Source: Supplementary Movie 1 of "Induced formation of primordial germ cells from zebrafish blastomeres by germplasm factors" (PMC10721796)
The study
Primordial germ cells (PGCs) are the embryonic precursors of sperm and eggs. The authors inject one-cell zebrafish embryos with a mix of mRNAs encoding germplasm factors, transplant cells from these donors into host embryos, and test whether the cells behave as PGCs.

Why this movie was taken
To follow donor cells in a living host. Donors also received GFP-UTRnanos3 mRNA, a reporter normally specific to PGCs (green). At about 4 h post-fertilization, about 10-20 donor cells were placed at the animal pole edge of each same-age host, whose own PGCs had been depleted with a dnd morpholino. Single panel: GFP over a greyscale transmitted-light view of one embryo. The printed clock runs from 0 to 300 min, with distinct images roughly 2 min apart; the stage at 0 min is not given. No scale bar. The files do not say whether the donor received the nine-factor or the thirteen-factor mix.

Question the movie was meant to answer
How do the transplanted donor cells behave in the host embryo over time, and where are they found?

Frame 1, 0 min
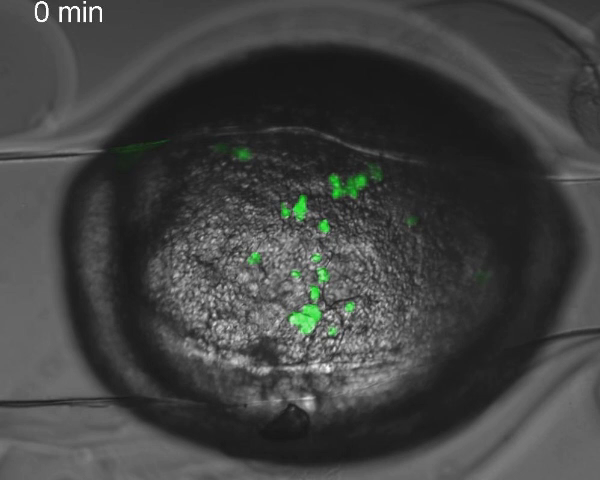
This embryo is a host whose own germ cells were depleted by dnd knockdown, so the GFP-positive cells should all be donor cells. In zebrafish, PGCs are specified by inherited germplasm, then become motile, pushing forward with blebs and following the chemokine Cxcl12a through the receptor Cxcr4b toward the future gonad. The reporter depends on RNA stability: in somatic cells miR-430 acts on the nanos3 3′UTR to clear the mRNA, whereas in PGCs Dnd and other germplasm factors protect it. Strong GFP is therefore consistent with PGC-like regulation, though at early stages GFP protein made before clearance can linger. The test is whether cells given germplasm factors but placed at the animal pole edge, away from a normal PGC origin, can migrate and gather as PGCs do.

The host has probably reached the end of gastrulation or the start of segmentation: a straight band with parallel edges, most likely the forming body axis, runs past the large donor clump, but no somites are yet clear. Donor cells are already spread over the tissue on one side of this axis: the clump lies near it, a looser group lies far from it, and single cells form a rough line between them with a few outliers. This spread could reflect active dispersal, tissue movements or how the graft was deposited; one frame cannot separate these.

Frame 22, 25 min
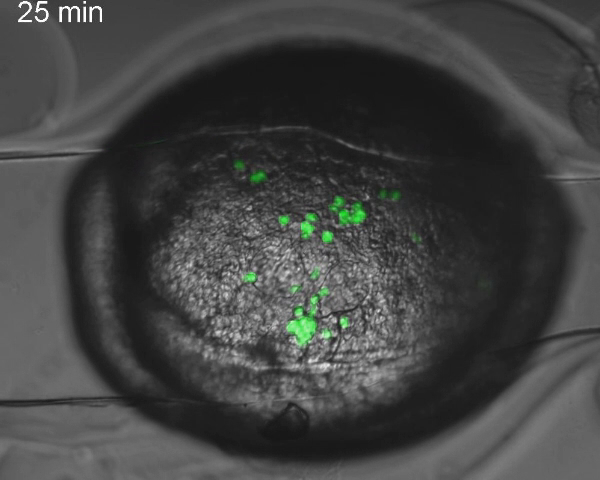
The donor cells are mostly carried by the host's dorsal convergence, in which lateral tissue moves toward the axis. Over 25 min nearly all of them, including well-separated outliers, shift toward the axis and largely keep their neighbours. The far group travels about three times as far as the clump, so the gap between them shrinks by roughly 15%. The texture of the host tissue moves the same way with the same gradient, fastest beside the far group and slower near the clump, while the axis stays put, so rolling of the embryo does not explain it.

Some donor cells go further than the tissue texture around them: the core of the far group by about half as much again, and an isolated cell beside the strand by about threefold. Weak motility could add this distance, or these cells may lie in a deeper, faster-moving layer than the texture that can be followed.

Locally, the donor cells also rearrange. Cells near the clump separate into smaller bodies, probably through division or loosening of touching cells, and one settles against the clump's edge. The far band becomes a tighter cluster, leaving two cells beside it. No donor cell yet breaks away from the general axis-ward movement, so directed PGC-like migration is not shown.

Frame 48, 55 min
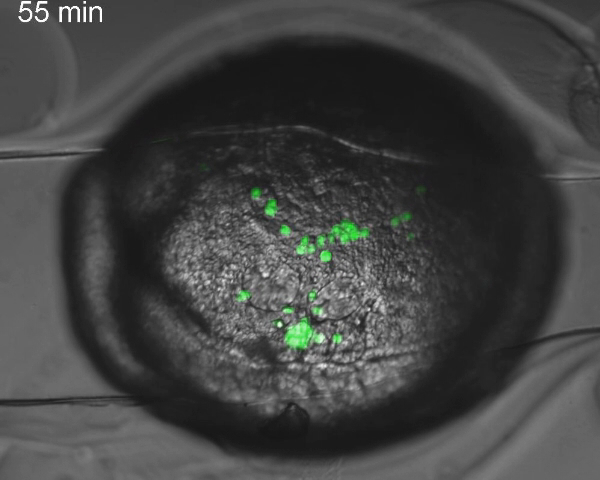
The host is now segmenting: furrows that mark somites become readable across the axis from about 30 min and sharpen by 55 min. They begin at about the level of the clump and run to one side of it, so the clump lies near the anterior end of the segmented trunk. Two rounded, side-by-side lobes also become sharply outlined between the clump and the far group. Their position beside the trunk argues against paired eyes; they could be thin places in the tissue over the yolk, but they remain unidentified.

Convergence still carries most donor cells. The far group again moves about three times as far as the clump, narrowing their gap by up to another tenth, and the host texture beside it moves the same way. The outlying pair moves about three times as far as the tissue around it and closes on its single neighbour, and the isolated cell, which ends up along one lobe's outer edge, also outruns its surroundings. These cells may be motile, or may sit in a faster layer.

The far group's cells line up into a loose row; one larger body there separates into smaller ones, through division or loosening. Beside the clump, the strand is drawn in or breaks up, while one small refractile cell stands apart, possibly dying. No cell yet makes a sustained run away from this convergence.

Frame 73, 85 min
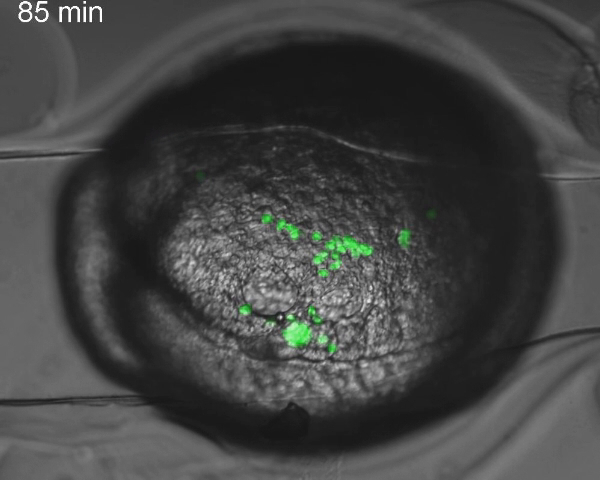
Some outlying donor cells now move further than the host tissue around them, even as convergence slows. The outermost cells of the far group travel about two and a half cell widths toward the axis and the group, while the tissue texture beside them shifts about half a cell width. The isolated cell slides about one cell width round the lobe's margin, although the lobe itself hardly moves. These differences fit active motility, although movement in a deeper, faster layer is not excluded.

The clump hardly moves and rounds up, suggesting its cells adhere to each other or are held by surrounding tissue. The far group keeps approaching, closing about another tenth of the gap, at closer to the pace of the tissue beside it. It also draws together, and the opposite outlying cells join into one small group.

The host's somites sharpen into regular blocks along the axis just beyond the clump, which supports placing the clump beside the trunk, nearer where gonads form.

One large, round cell in the far group becomes two smaller ones by 65 min, probably by division. Refractile fragments near the clump probably mark a dying cell.

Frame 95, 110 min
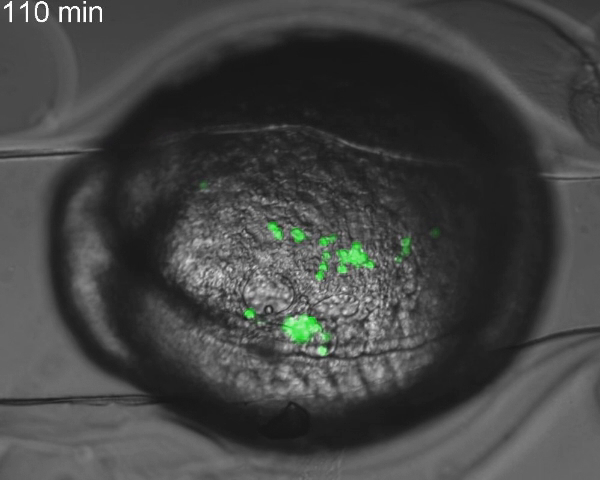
The donor cells are now gathering into two aggregates, and the movement is becoming more local than a shared drift. Within about 10 min, the small cells on the lobe-facing side of the clump cross roughly one to two cell widths and join its edge. The clump shifts slightly toward them, while the cell at the outer lobe margin stays apart. Tissue flow alone explains this less easily, so cell adhesion, weak motility or both probably contribute, though overlap in projection could exaggerate the contact.

The far group's core also compacts, leaving a short chain of cells trailing toward the lobes. Host convergence has nearly stopped beside the outliers, where the tissue texture barely moves, yet their outermost cell still advances about one cell width and closes on its neighbour. The gap between groups shrinks by roughly a tenth.

The host's somite boundaries sharpen, confirming ongoing trunk segmentation beside the clump. PGCs also cluster on their way to the gonad, but clustering alone does not establish chemokine-guided migration.

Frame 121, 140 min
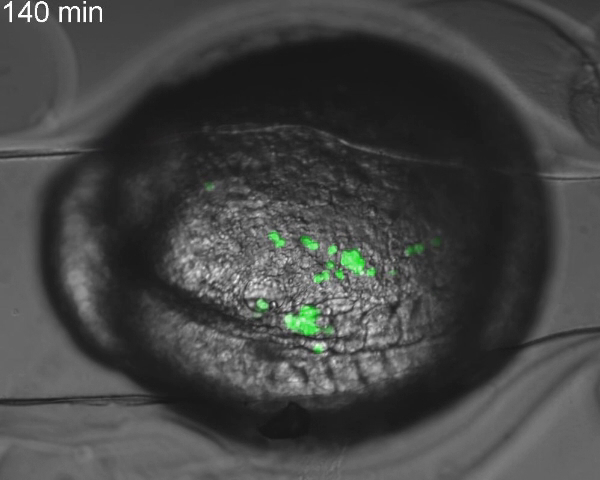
Individual donor cells now move differently from the tissue they sit in, so passive transport no longer explains the whole pattern. In the far group, a touching pair of bodies on the lobe-ward flank moves about one cell width toward the core, while the tissue texture around it shifts slightly the opposite way. On the opposite flank, two cells instead turn away from the core and line up with the outermost cell, while a dim former neighbour slips coreward. The cell at the outer lobe margin moves trunkward until it overlaps the lobe, by more than a cell width and against a slight headward shift of its surroundings. These opposed paths fit active motility, but they argue against one common target, and a sliding deeper layer is not excluded.

The clump extends a bulge toward the far group, and the gap between the groups closes by about 15%. The clump's own share of this is small and matches the sideways shift of the axis and nearby tissue, so it is probably carried.

Somite furrows now show on both sides of the axis and one end of the body protrudes further, consistent with convergence and extension. The clump lies beside the segmented trunk, but arrival at a gonad is not shown.

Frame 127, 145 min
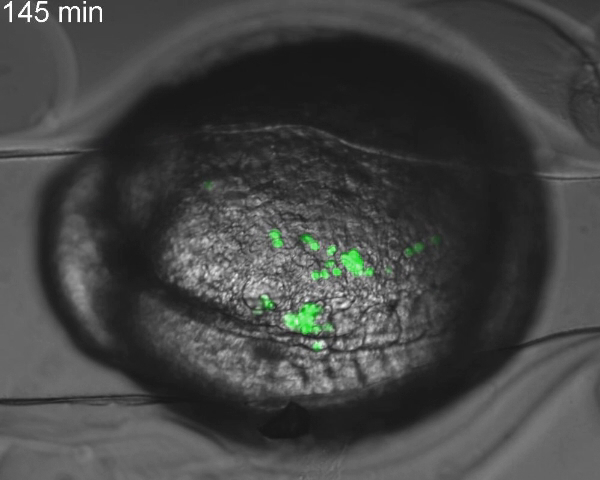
Over these 5 min the donor cells mainly change shape and contacts rather than travel. The two aggregates keep nearly the same spacing, so the earlier approach has paused or slowed, and no cell makes a directed run.

On the clump-facing flank of the far group, an elongated body separates into two rounded cells. Two distinct cells occupied this place at 125 min before touching, so this is more likely contact being lost than division. The elongated pair on the lobe-ward flank stays together and hardly advances, so its earlier approach to the core has also paused.

The signal over the lobe changes most, becoming irregular, with a compact bright part and a dimmer part beside it. A dim body already lay at this cell's edge by 135 min, so these are probably neighbouring cells at different depths, although blebbing or a shape change could add to it. The clump's outline grows more lobed without cells leaving, which fits weak protrusive activity or jostling.

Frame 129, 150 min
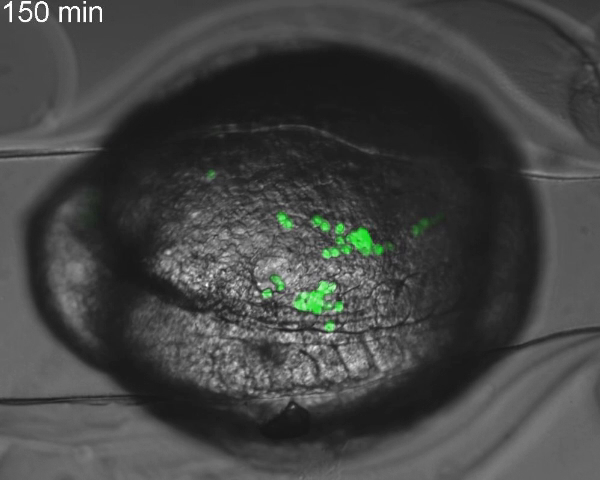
The donor cells show no active migration here; the whole host has rolled and refocused. Cells in both aggregates, the cell beside the axis and the somites shift together within one image step while the surrounding mount stays still, and the spacing between the aggregates barely changes. The slight smearing of the outermost cells and the smaller shift of the isolated outlier fit a turning, curved embryo, perhaps helped by the host's own elongation.

The sharper view resolves the irregular donor signal over the lobe into two bodies, one rounded and one elongated, in the places of its dim and bright parts. They are probably neighbouring cells at different depths, which weakens blebbing or fragmentation as the explanation. The clump also resolves into rounded cells in loose contact, including one on its far edge that was previously dim, so its apparent lobing is probably partly cell packing.

Somite boundaries are crisper too, but this does not show new segmentation. The clump remains beside the trunk axis, with no evidence yet that it has reached a gonad.

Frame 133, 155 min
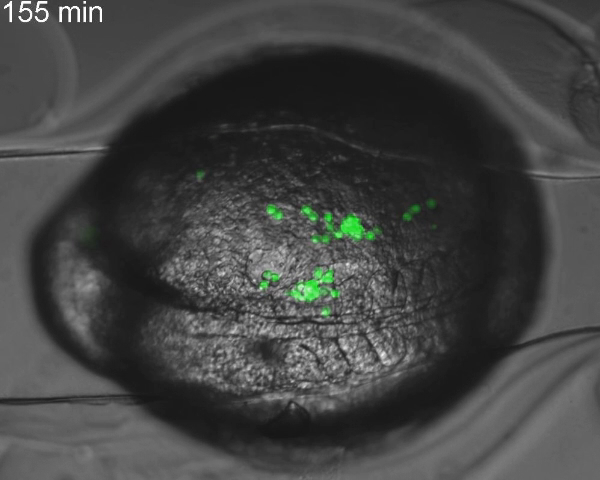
The host is still turning, so most of the donor cells' movement is passive. Both aggregates, the isolated outlier and the axis shift in one broad direction, and the gap between aggregate centres stays nearly constant. A dim, defocused signal near the protruding body end moves the opposite way, as expected if it belongs to a cell at another depth in a rotating embryo. More somite boundaries come into view across the axis, probably exposed by the turn rather than newly formed.

Beside the lobe, the elongated donor body now appears as two rounded ones, next to its separate neighbour. Division is possible within 5 min, but so is a touching pair seen from a new angle. The smear beyond the far group likewise resolves into separate rounded cells. The cell beside the axis moves slightly off it toward the clump, by less than a cell width, which parallax could explain. Active migration and gonad arrival remain undemonstrated.

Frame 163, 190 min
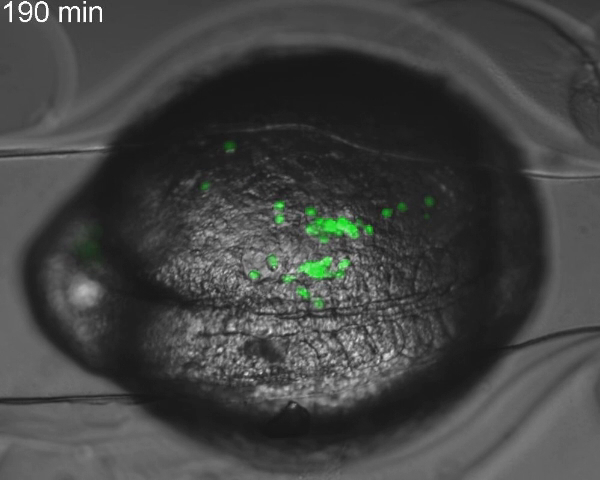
The clump now moves through the host tissue, the best evidence so far for motility. It shifts gradually away from the axis toward the far group, about three times as far as either the axis or the tissue texture around it, and also goes trunkward while that texture moves slightly headward. The gap between the aggregates falls by 30–40%. Slow residual rolling explains only the smaller, shared part. The cell beside the axis stays there and others trail behind the clump, so the donor cells do not move as one sheet, although sliding of a deeper layer is not excluded.

The far group takes in flanking cells and lengthens along the body axis. A pair beyond it first draws together, then splits, one member approaching the group while the outermost cell hardly moves. The donor cells by the rounded lobe also part, one now overlapping it.

Somite boundaries sharpen on both sides of the axis and place the clump beside the most anterior visible somites. The lobe has shrunk and is losing its outline, unlike a growing ear primordium, so it remains unidentified. In normal zebrafish, PGCs gather around somites 1–3 before moving on to somites 8–10 [PMC3171466], but guidance is not shown here.

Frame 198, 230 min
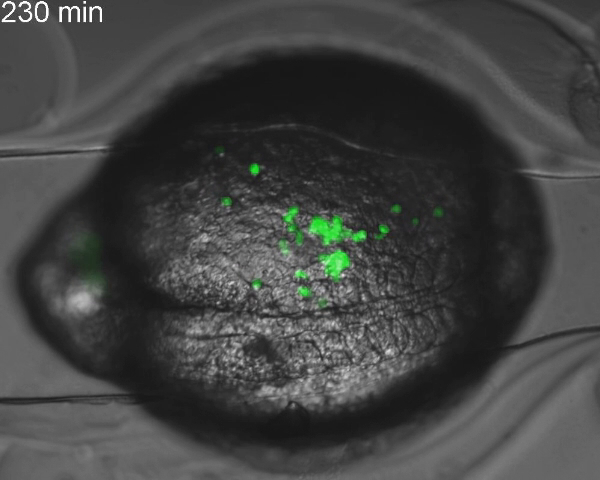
Individual donor cells now leave their neighbours, which strengthens the case for motility. Between about 215 and 230 min, one cell detaches from the clump's headward edge and travels roughly two cell widths toward the far group. The cell that was over the lobe moves the same way, while the cells beside the axis hardly move and the clump itself shifts trunkward. The host texture here moves slightly toward the axis and headward, against these paths, so simple drift does not explain them, although cells lying at different depths could contribute.

The clump rounds up mostly by reorganising: its trunkward pair merges into it and its headward edge empties, while its trunkward edge barely advances. Its apparent shift is therefore largely compaction, probably through cell adhesion. The far group also compacts, and the two remain separate but slightly closer.

The isolated outliers on the headward, axis-distant side advance together toward the axis and the trunk, by about two and a half to three cell widths. The host tissue beside them moves only about half a cell width, and slightly headward, so dorsal convergence cannot carry them that far and they are probably migrating. The donor cells are thus gathering beside the anterior trunk, but neither chemokine guidance nor gonad arrival is shown.

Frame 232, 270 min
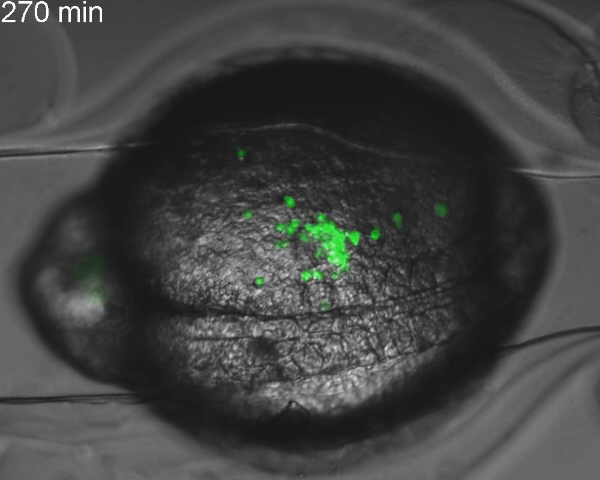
The donor cells have now joined their two aggregates into one continuous group beside the anterior somites. By about 250 min a bridge spans the gap. The group then passes through a branched stage with projecting cells before settling into a denser, elongated band by 270 min. Contact in projection need not mean adhesion, but it persists as the shape remodels, so cell adhesion probably helps hold the group together.

Two cells between the clump and the axis first meet and then line up beside the clump's headward edge. The cell nearer the axis moves away from it by one to two cell widths, while neighbouring somites and the dim axial cell barely shift. Across the group, the brightest outlier moves steadily inward by four to five cell widths, about twice as far as its neighbours, including one farther out, while the host tissue along its path moves no more than about half a cell width. Convergence therefore cannot explain that run, and these cells are probably migrating. Inward paths from different sides fit a shared attractant such as Cxcl12a, but the movie does not test this.

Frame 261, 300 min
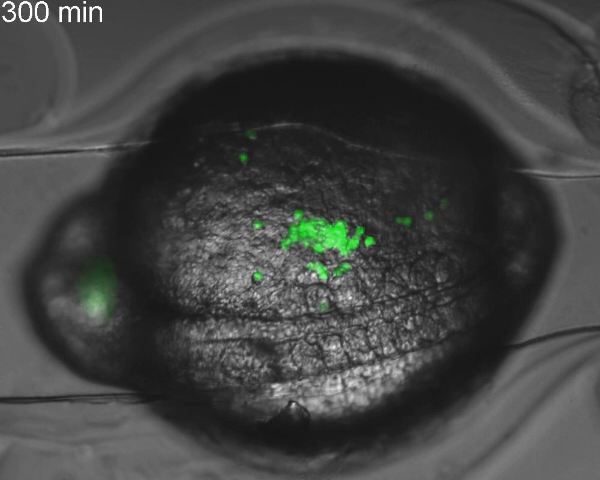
The donor cells pack into a main cluster beside the anterior trunk somites and then largely hold there. Most remodelling is over by about 285 min: loose cells on the axis-distant flank, including the brightest outlier, close up by one to two cell widths, and the oblique group becomes a compact band parallel to the axis. Its somite-facing end breaks away and stays beside the somites as a small cluster near the earlier pair, so the "one continuous group" was partly transient.

The dim axial cell and the host tissue barely shift meanwhile, making wholesale drift a poor explanation; motility plus cell adhesion is more likely. Two outlying bodies each resolve into two, through division or separation.

In normal zebrafish, PGCs gather around somites 1–3 before moving on to somites 8–10 [PMC3171466]. The band lies beside roughly the first four visible somites, so its place is PGC-like but it has not moved on to the later station. Several outliers remain unassembled. A defocused signal at the protruding, somite-free body end, probably the head, about doubles in peak brightness; it could be donor cells in the head coming into focus or another source of fluorescence. Neither chemokine guidance nor gonad arrival is shown.

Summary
Donor cells carrying germplasm mRNAs keep a strong GFP-UTRnanos3 signal throughout, consistent with PGC-like protection of the reporter mRNA, though lingering GFP could contribute. Outside the head, the GFP-positive area stays within about 10%, so there is no sign of large loss or expansion, though clumping hides cell numbers. At 0 min the cells are scattered on one side of the forming axis: a clump near it, a looser far group and single cells. Somite furrows are readable from about 30 min. Until about 110 min, the host's dorsal convergence carries most donor cells, although some outliers move up to three times as far as the tissue around them. From 85 to 145 min, small cells join the clump and some cells move against the local tissue shift. Whole-embryo rolling dominates at 150–155 min.

By 190 min the clump has moved off the axis, about three times as far as its surroundings, and lies much closer to the far group. From 190 to 270 min, outliers run inward through nearly still tissue and the aggregates make contact. By 285–300 min most donor cells form a compact band beside the anterior trunk somites, while a small cluster stays nearer the axis. Probably, convergence first brings cells nearer, and motility and adhesion gather them.

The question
The movie answers this partly. Donor cells change from a scattered population (0 min) to two aggregates (85–230 min) and then to one main cluster beside roughly the first four visible somites (300 min). Normal PGCs also gather around somites 1–3 before moving on to somites 8–10 [PMC3171466]; that later move is not seen here. The best evidence for active movement is at 190–285 min, when outliers and clump cells take diverging paths while the host tissue barely shifts.

Assembly is incomplete: outliers remain on both sides, and a diffuse signal lies in the protruding body end. The movie does not show arrival at a gonad, Cxcl12a guidance or germ-cell fate. It has no control donor cells, and rolling, depth and projection limit the tracking.

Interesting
The main clump leaves the axis instead of staying there (155 to 300 min). In normal embryos, PGCs that have reached the gonad region are kept out of the somites by lipid phosphate phosphatases, and the gut bars the midline [PMC4837475]; whether such cues act on these cells this early is unknown. Confidence is moderate, because the clump outruns the tissue around it but may lie in a different layer. Three-dimensional tracking against labelled somites, in hosts with or without Cxcl12a and with Cxcr4b-deficient donors, would test this.

The aggregates touch, remodel and partly separate again before compacting (250 to 300 min). Eel PGCs also coalesce and break apart while migrating [PMC3171466]. Contact could be adhesion or only a shared destination. The remodelling is clear, but its cause is not. Membrane-labelled donors, with and without E-cadherin function, would separate these.

A diffuse GFP signal appears at the protruding body end, probably the head, as the embryo rolls and then brightens (150 to 300 min). It could be donor cells stranded near the graft site, which might lack guidance or have taken a somatic fate. Cells turning into focus or autofluorescence are alternatives, so confidence is low. Optical sectioning with a donor lineage dye, then staining for Vasa and somatic markers, would tell.

